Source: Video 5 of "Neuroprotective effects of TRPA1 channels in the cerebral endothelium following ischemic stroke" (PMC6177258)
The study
The authors ask whether the calcium-permeable channel TRPA1 in the endothelial cells of mouse cerebral arteries responds to low oxygen and to 4-HNE, a lipid peroxidation product, and whether it matters for artery diameter and stroke damage. They use calcium imaging, pressurised arteries and a stroke model.

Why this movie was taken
It is the untreated recording, before 4-HNE is added to the same field (Video 6). A cerebral artery from a Tek:Gcamp6f mouse was cut open and pinned flat, endothelium facing up, in warm (37°C) saline with normal oxygen. Only endothelial cells express the calcium sensor GCaMP6f (greyscale, brighter when calcium rises). CPA (30 µM) prevents calcium release from internal stores and EGTA-AM (10 µM) limits calcium spread inside cells, to isolate calcium influx. Single panel, widefield epifluorescence, 60x objective, recorded at about 30–55 frames/s; the printed clock runs 00:00 to 00:29, read as seconds. No scale bar; the methods give a field about 138 µm wide.

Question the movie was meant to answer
Without any added stimulus, do local calcium signals occur in these cells, and if so where, how often and how large?

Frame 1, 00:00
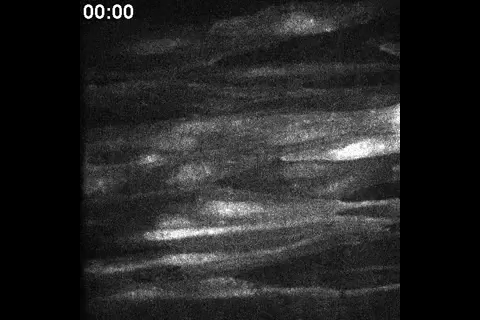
The artery's endothelium, the single cell layer that lines the lumen, lies face up here as long, narrow cells running in parallel, a shape that endothelium elsewhere adopts along the direction of blood flow. In intact vessels, calcium entering these cells can open calcium-activated potassium channels. The resulting hyperpolarisation passes through gap junctions to the smooth muscle, which relaxes and widens the artery. Earlier work in cerebral arteries places TRPA1 near the endothelial projections that reach the muscle, so brief, local entry there could affect artery diameter.

CPA blocks the SERCA pump, so the stores cannot refill and release is removed, while EGTA-AM buffers calcium before it spreads. A brief, confined GCaMP6f flash should therefore report influx, though not which channel carried it; store depletion can itself open other entry pathways.

At time zero the cells are unstimulated and unequal: a few spindle-shaped cells glow strongly beside dim neighbours. Many are brightest at a swollen middle, probably the thick region around the nucleus. Widefield brightness mixes resting calcium with sensor level and cell thickness, so bright does not mean active. A small bright patch in one cell could be an event or a fixed feature; only its change over time can tell.

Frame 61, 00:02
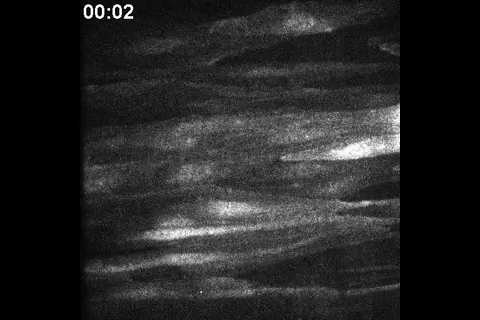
One endothelial cell ends a local calcium event, which settles the doubt about the small bright patch: it was a transient signal, not a fixed feature. The patch, about 8 µm long and 4 µm wide at half height, holds near its peak for the first half second, is down by half at just over 1 s and is gone by 00:02. Cells around it keep their brightness and outline, so a focus shift is unlikely. The signal does not visibly travel along the cell or into its neighbours.

With stores disabled, the source was most likely calcium entering through a small group of plasma membrane channels, though which channel is unknown. The fade probably means those channels closed while EGTA and diffusion removed free calcium and membrane pumps exported it; SERCA could not help. Its rise came before the recording, so its full duration is unknown.

Most of the strongly glowing cells stay level, consistent with sensor level, thickness or resting calcium. The far part of the tapered bright cell, at the field's edge, is an exception and gains a little over a tenth, too slowly for a brief opening.

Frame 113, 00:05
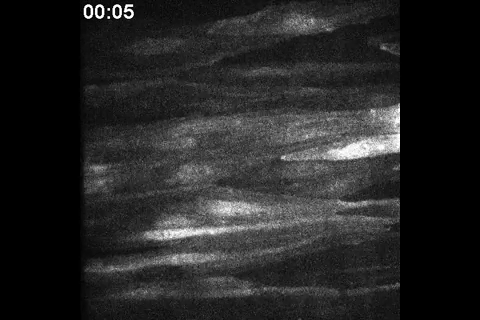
A new local calcium signal is starting in an endothelial cell at the edge of the field, after more than two seconds in which no strong event stood out from the flicker. Part of this cell, about 6 µm long at half height, was dim at 00:02. It begins to brighten only in the last few tenths of a second and is distinctly brighter by 00:05, while the adjacent cells hold steady, which argues against a focus change.

This catches the rising phase that the first event lacked. With stores disabled, a quick, confined rise is best explained by a few membrane channels opening and admitting calcium faster than EGTA and the export pumps remove it. Which channel opened is unknown, and the peak may not have been reached. Just before it, a thin strip of another cell brightens by about a fifth for roughly half a second, a weaker candidate for influx.

Unstimulated cells thus seem to produce sparse, separate influx events, with no sign of a wave linking neighbours. Separately, the two bright cell bodies at the opposite edge brighten slowly, by less than a tenth, which is too gradual for such an opening.

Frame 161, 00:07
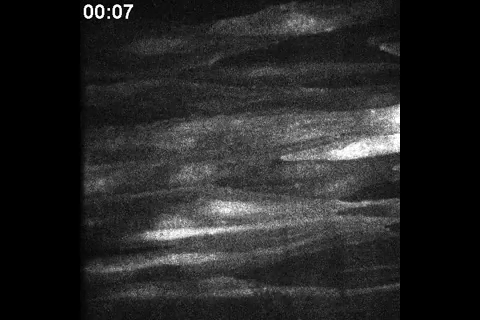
The endothelial cell at the edge of the field ends the influx event that began just before 00:05. Its GCaMP6f signal is already weaker within about 0.4 s, halves in about 0.8 s and reaches its surroundings by 00:07, so it stayed above half its peak for about 1.4 s. A fainter patch beside it remains at 00:07, either residual calcium or, more likely, the steady glow of a thicker part of the cell.

A fall starting this soon suggests that the channels stayed open only briefly, so that EGTA and plasma membrane export overtook entry. Calcium itself may have dropped sooner, because the sensor takes time to release it. The signal again fades in place without lighting up neighbours.

No other brief event stands out, although a small spot lower on the same side is slightly brighter at 00:07. The two bright cell bodies at the opposite edge keep brightening, the upper one by about a tenth, with no visible shift of their borders. That pace fits a gradual gain in calcium across part of a cell better than single openings, but a slow focus change there is not excluded.

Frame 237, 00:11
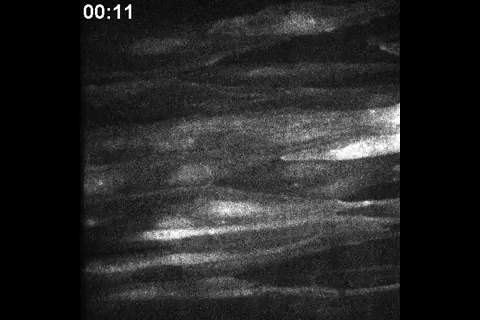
Three endothelial sites admit calcium in this interval. In a moderately bright cell near the middle of the field, a spot about 4 µm across roughly doubles in brightness at about 00:08 and is gone soon after 00:09, above half its peak for only 0.9 s. Its surroundings stay steady, which argues against movement. It is smaller than the first patch, as expected if fewer channels opened, or opened more briefly, under EGTA buffering.

A second cell, at the edge of the field on the side of the earlier event, brightens more than twofold at a small spot, peaks just after 00:09 and declines over about 2 s, with only a slight rebound before 00:11 ends. The slow decline could mean longer or repeated openings at one membrane site.

A third spot, in a thin cell strip on the opposite side, rises by about 40% from late 00:10 while the rest of the strip stays level. A change confined to one part of the strip points to influx, not focus.

No signal visibly spreads to neighbours, so the brief activity still looks sparse and local. The upper of the two bright cell bodies at that edge gains a little more.

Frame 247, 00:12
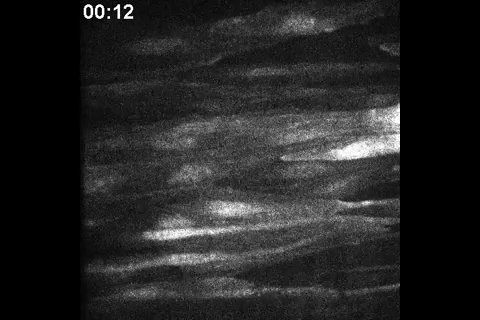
The influx site in the thin cell strip stays active over this interval of under a second, while the endothelium elsewhere produces no new event. The strip's spot peaks just before 00:12 and is still about 40% brighter than before it rose, and the rest of the strip stays level, so the channels there are probably still open or have only just closed.

Two compact spots at the opposite edge of the field dim, but so do the cells around them, by a similar fraction, as the whole field begins to darken slightly. A small focus or tissue shift is therefore enough to explain that fade, and it says little about whether calcium was cleared from those sites. It adds no support for a membrane site that reopened.

The strongly glowing cells lose only a little signal, and no signal visibly spreads along a cell or to its neighbours.

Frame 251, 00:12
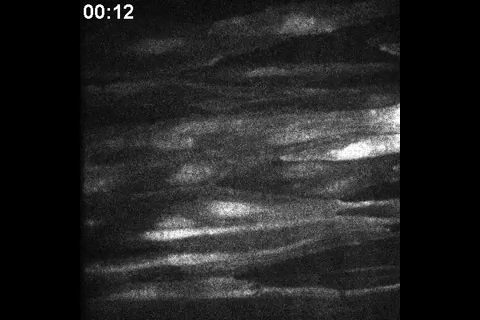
The influx event in the thin cell strip begins to end over this interval, a small fraction of a second. Its spot loses about a tenth of its signal while the rest of the strip is unchanged, so the loss is local and fits channels closing as EGTA and membrane export overtake entry.

Most other cells, including some strongly glowing ones, dim together by a few per cent as fine detail in the field stays crisp. A shared change across separate cells is better explained by a slight focus or tissue shift than by calcium. The small spots at the opposite edge follow that shared change, so nothing can be concluded about influx there.

No new event starts, but the earlier ones took about a second to rise and fall, so an interval this short could miss all but the start of one.

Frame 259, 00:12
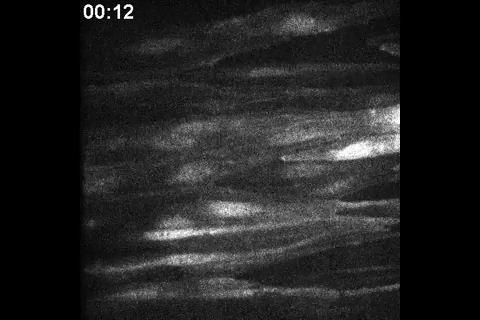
The influx event in the thin cell strip ends in this fraction of a second. Its GCaMP6f spot falls back to the level it had before 00:11, while the rest of the strip does not change, so it stayed above half its peak for about 1.4 s. That rise and fall in one place fits a few membrane channels opening and closing, and rules out a fixed thick or sensor-rich part of the cell as the source of the change.

The rest of the field darkens by a few per cent more, though not evenly: most cells dim, including the swollen middles near the centre and the tapered tip of the strongly glowing cell, while cells along one border look slightly brighter. Cells at different depths moving through focus would do this. The compact point at the tapered tip dims with the others and shows no influx of its own.

No signal visibly spreads along a cell or between neighbours.

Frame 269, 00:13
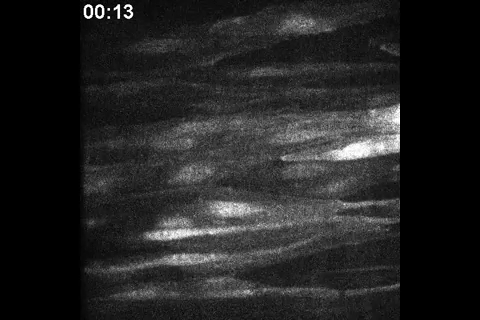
The endothelium shows no local calcium event over this interval of well under a second. Most cells that had dimmed begin to brighten again together, including the swollen middles near the centre, the strongly glowing cells and the tapered tip, as expected when the sheet returns toward its earlier focus. A calcium rise would hardly start in so many separate cells at the same moment under EGTA.

The compact point at the tapered tip recovers in proportion to the field, so it behaves as a fixed thick or folded cell end, although a slow, weak event cannot be excluded in so short a time. The spot in the thin cell strip stays at its resting level while its surroundings recover, which supports reading its earlier rise as a real transient. The faint spots at the opposite edge brighten only with the cells around them, so reopening there gains no support.

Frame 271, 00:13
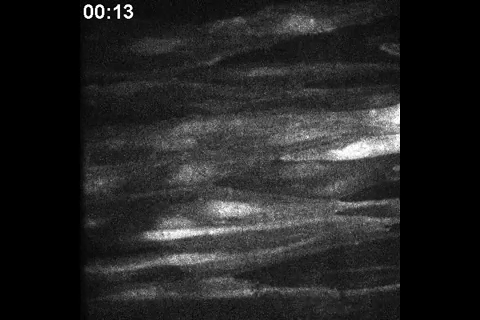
The endothelium produces no clear new calcium event in this fraction of a second. Most cells, among them the swollen middles near the centre, the strongly glowing cells and the tapered tip, continue to brighten slightly together as the sheet returns to focus. The tip's share of the total signal stays within its earlier scatter, so neither an influx nor the end of one is needed there, and a fixed cell end remains the simplest reading.

No signal visibly spreads along a cell or to neighbours. The interval is far shorter than any of the events seen so far, so it does not change the estimate of how often channels open.

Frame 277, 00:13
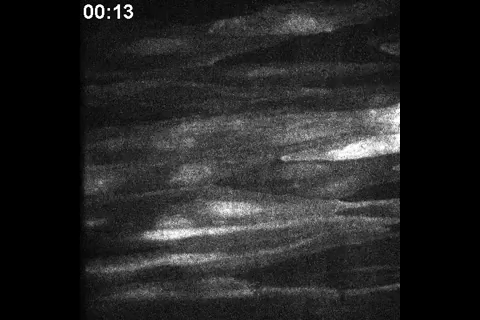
The endothelium still shows no clear calcium influx in this fraction of a second, and the tapered tip of the strongly glowing cell now looks more like a fixed structure. The tip regains its compact bright point with no new glow in the adjoining cell body, just as some neighbouring borders sharpen and others soften. Cells lying at slightly different depths and shifting through focus would do this, so the tip's earlier fading need not have been EGTA and membrane export clearing calcium. Repeated brief openings at one membrane site remain possible but are not needed.

A small streak in a dim cell at the edge of the field also becomes better defined. That could be weak influx, but it changes along with the focus, so I would not count it unless it rises further and then fades.

The swollen middles of the central cells hold their GCaMP6f signal to within the flicker, so resting calcium there shows no detectable change.

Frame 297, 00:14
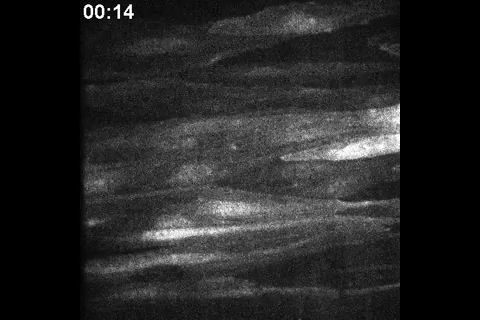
A cell near the middle of the endothelial sheet starts a new local influx event. A compact point about 3 µm across rises over the last half second and stands out clearly at 00:14, while its immediate surroundings do not brighten. A few membrane channels opening could produce this, because EGTA would confine the calcium near its entry site. Fine detail in the field softens slightly over the same time, so a structure coming into focus is an unlikely cause. The point lies about 7 µm from the small signal seen around 00:08, so it is a different site.

The streak in the dim cell at the edge of the field brightens by about a third, although overall brightness has settled. It lies where a spot rose and fell around 00:09, so the same membrane site probably admits calcium again. Part of the gain could still come from the slight softening, as nearby cells at that edge also brighten a little.

The swollen middles of the central cells change by only a few per cent, with no sign of a shared calcium rise.

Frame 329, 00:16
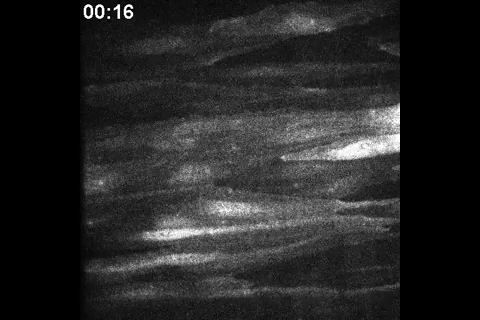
The cell near the middle of the endothelial sheet keeps admitting calcium at the site that lit up at 00:14. Its compact point broadens into a weaker patch about 5 µm long within about a second, still clearly above the level it started from, and at 00:16 a small point stands out again at the same place. Entry therefore probably slowed without stopping, so that calcium spread a little while EGTA and membrane export removed it, before channels reopened.

The streak in the dim cell at the edge of the field peaks just before 00:15 and loses about a third of its brightness by 00:16. This is its second rise and fall in the recording, which supports repeated influx at one site.

Focus shifts a little again around 00:15. Several strongly glowing cells dim briefly and recover, while cells at one edge brighten, so those shared changes do not report calcium. No signal visibly spreads between cells.

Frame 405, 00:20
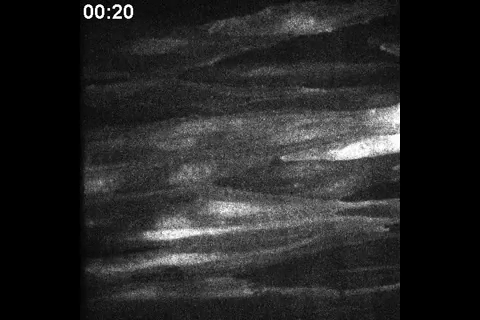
A cell near the middle of the endothelial sheet produces a strong local calcium influx event at the site active at 00:14. A patch about 6 µm long brightens within about 0.7 s, stays near its peak until about 00:18 and is nearly gone by the start of 00:19, more than doubling its local brightness. The return to within about half a micrometre supports a fixed group of channels that reopen. The plateau of more than a second suggests sustained or repeated openings before EGTA and membrane export cleared the calcium. A second, briefer signal, about half a second long, appears on the margin of another cell around 00:18–00:19.

One strongly glowing spindle-shaped cell also changes slowly: its swollen middle gains about 15–20% by 00:20, without a visible change of outline, while bright cells beside it stay nearly level. This looks like calcium building up over much of the cell body, perhaps because entry exceeds export when SERCA is blocked. A local change of depth is less likely but not excluded. The two bright bodies at the field's edge also gain a little more.

No signal visibly spreads between cells.

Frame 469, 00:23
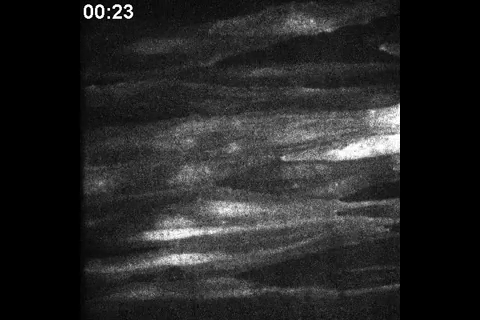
Endothelial cells produce several local calcium influx events. A small spot about 11 µm beyond the tapered tip of the strongly glowing cell flares around 00:21, above half its peak for only 0.7 s. By 00:22 the site active at 00:14 and 00:16–00:18 lights up again, about 15 µm away from that spot; it grows for about a second and is a patch about 6 µm long at 00:23. Its centre is within about half a micrometre of the earlier ones, so one fixed site, perhaps a channel cluster, is admitting calcium repeatedly. At the far edge of the field, beside the strongly glowing cell, a dim cell doubles its signal locally within about a second.

The spindle-shaped cell whose swollen middle was slowly brightening gains about another 15%, while bright cells beside it stay level, which favours a cell-wide calcium rise over focus.

The near-coincident timing could suggest spread, but no calcium signal visibly bridges the sites, and CPA removes the store release that usually carries waves. Independent openings are more likely.

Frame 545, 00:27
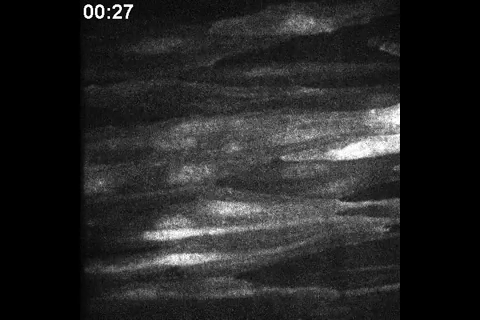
The recurrent site near the middle of the sheet admits calcium in repeated bursts. Its patch weakens by about half within a second of 00:23, recovers by 00:24, weakens again around 00:25, recovers within half a second and then stays clearly visible to 00:27. Between bursts it never falls back to its resting level, and its centre does not move by more than about half a micrometre. A fixed channel cluster reopening before EGTA and membrane export can clear the calcium would do this. In mesenteric arteries, TRPV4 channels open cooperatively, and agonists activate them at the endothelial projections to muscle (PMC3765507); whether this site is such a projection is unknown.

Elsewhere, the dim cell at the far edge shows a second peak around 00:24 and is back to rest soon after 00:25. The pointed end of another cell at that edge peaks around 00:23–00:24, and a patch in a swollen cell middle flashes for about 0.4 s around 00:26.

The spindle-shaped cell levels off around 00:24–00:25, about 45% above its earlier level relative to its neighbour. The two bright bodies at the field's edge peak and begin to dim. The slow rises therefore follow different time courses in different cells.

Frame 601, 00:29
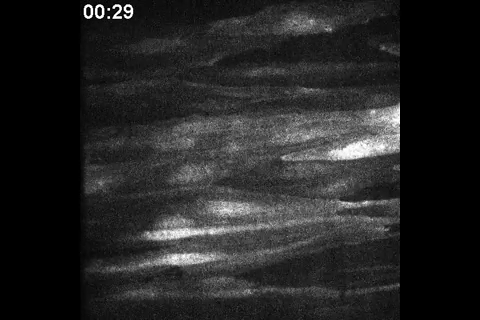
The recurrent site near the middle of the sheet reaches its strongest signal and is still active as the recording closes. Its patch brightens through 00:28 to about 7 µm long, the widest this site has clearly reached, then falls by about a fifth in the last half second but remains well above its resting level at 00:29. More channels, or longer openings, probably outpaced EGTA and membrane export before entry slowed. The spindle-shaped cell keeps its raised signal, while the two bright bodies at the field's edge continue to dim, so at least some slow rises reverse without treatment.

Without added stimulus, this endothelium thus shows about 15 local rises at about 11 sites in 29 s, mostly 3–8 µm long and staying above half their peak for about 0.4–2.5 s. None visibly spreads between cells. A few cells also change slowly over much of the cell body. This is the baseline for 4-HNE; without a blocker, the recording cannot assign these events to TRPA1.

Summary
Endothelial cells can use brief calcium entry to open potassium channels; the resulting hyperpolarisation can spread to the muscle and widen the artery. Here CPA prevents store release and EGTA limits spread, so a confined GCaMP6f flash most likely reports channels opening in the plasma membrane.

One patch about 8 µm long was bright at 00:00 and gone by 00:02. Another, at the field's edge, rose at 00:05. Spots followed near the middle around 00:08, at the edge around 00:09 and again just before 00:15, and in a thin cell strip around 00:11–00:12. One site near the middle was active at 00:14–00:19 and from 00:22 to the end. Other sites flashed around 00:18, 00:21, 00:22–00:25 and 00:26. No signal visibly spread between cells. More slowly, a spindle-shaped cell brightened by about 45% relative to its neighbour from about 00:16 to 00:25 and stayed bright, and two bodies at the field's edge brightened until about 00:24 and then dimmed. A shift of focus darkened most of the field around 00:12–00:13.

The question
Largely answered. Yes, local signals occur without added stimulus. They arise in separate patches of individual cells, several near the middle of the sheet and others at the edges. I counted about 15 local rises at about 11 sites in 29 s, roughly one every 2 s across the field. Most were 3–8 µm long, stayed above half their peak for about 0.4–2.5 s and reached about 0.4–1.9 times local baseline above rest on the displayed scale. That scale includes background, so these are not true calcium amplitudes. Merging of bursts and the weakest candidates make the count approximate. Position relative to projections cannot be seen, and the channel is not identified.

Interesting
1. One site near the middle was active in two bouts, with repeated peaks whose centres agree to within about half a micrometre, and it was still active at the end. This could be a fixed channel cluster, perhaps at a projection to muscle. I am confident of the recurrence, not of its cause. Staining for TRPA1 and imaging gaps in the internal elastic lamina at that site would test it.

2. A few cells changed slowly over much of the body while neighbours held level. With SERCA blocked, entry could exceed export, for example through store-operated channels, but local depth changes or sensor effects remain possible, and near-saturated display would hide such rises in the brightest cell. The spindle cell is dim at the start of the later recording of the same field, so its glow is not a constant. Confidence is high for the brightness change and moderate for calcium. A ratiometric dye and removal of external calcium would test it.

3. Two sites about 15 µm apart were active in succession around 00:21–00:22. This could be chance or a local link, such as a membrane potential change altering the drive for calcium entry. Confidence is low from one pair. Event timing against shuffled data, and then with gap junctions blocked, would test it.

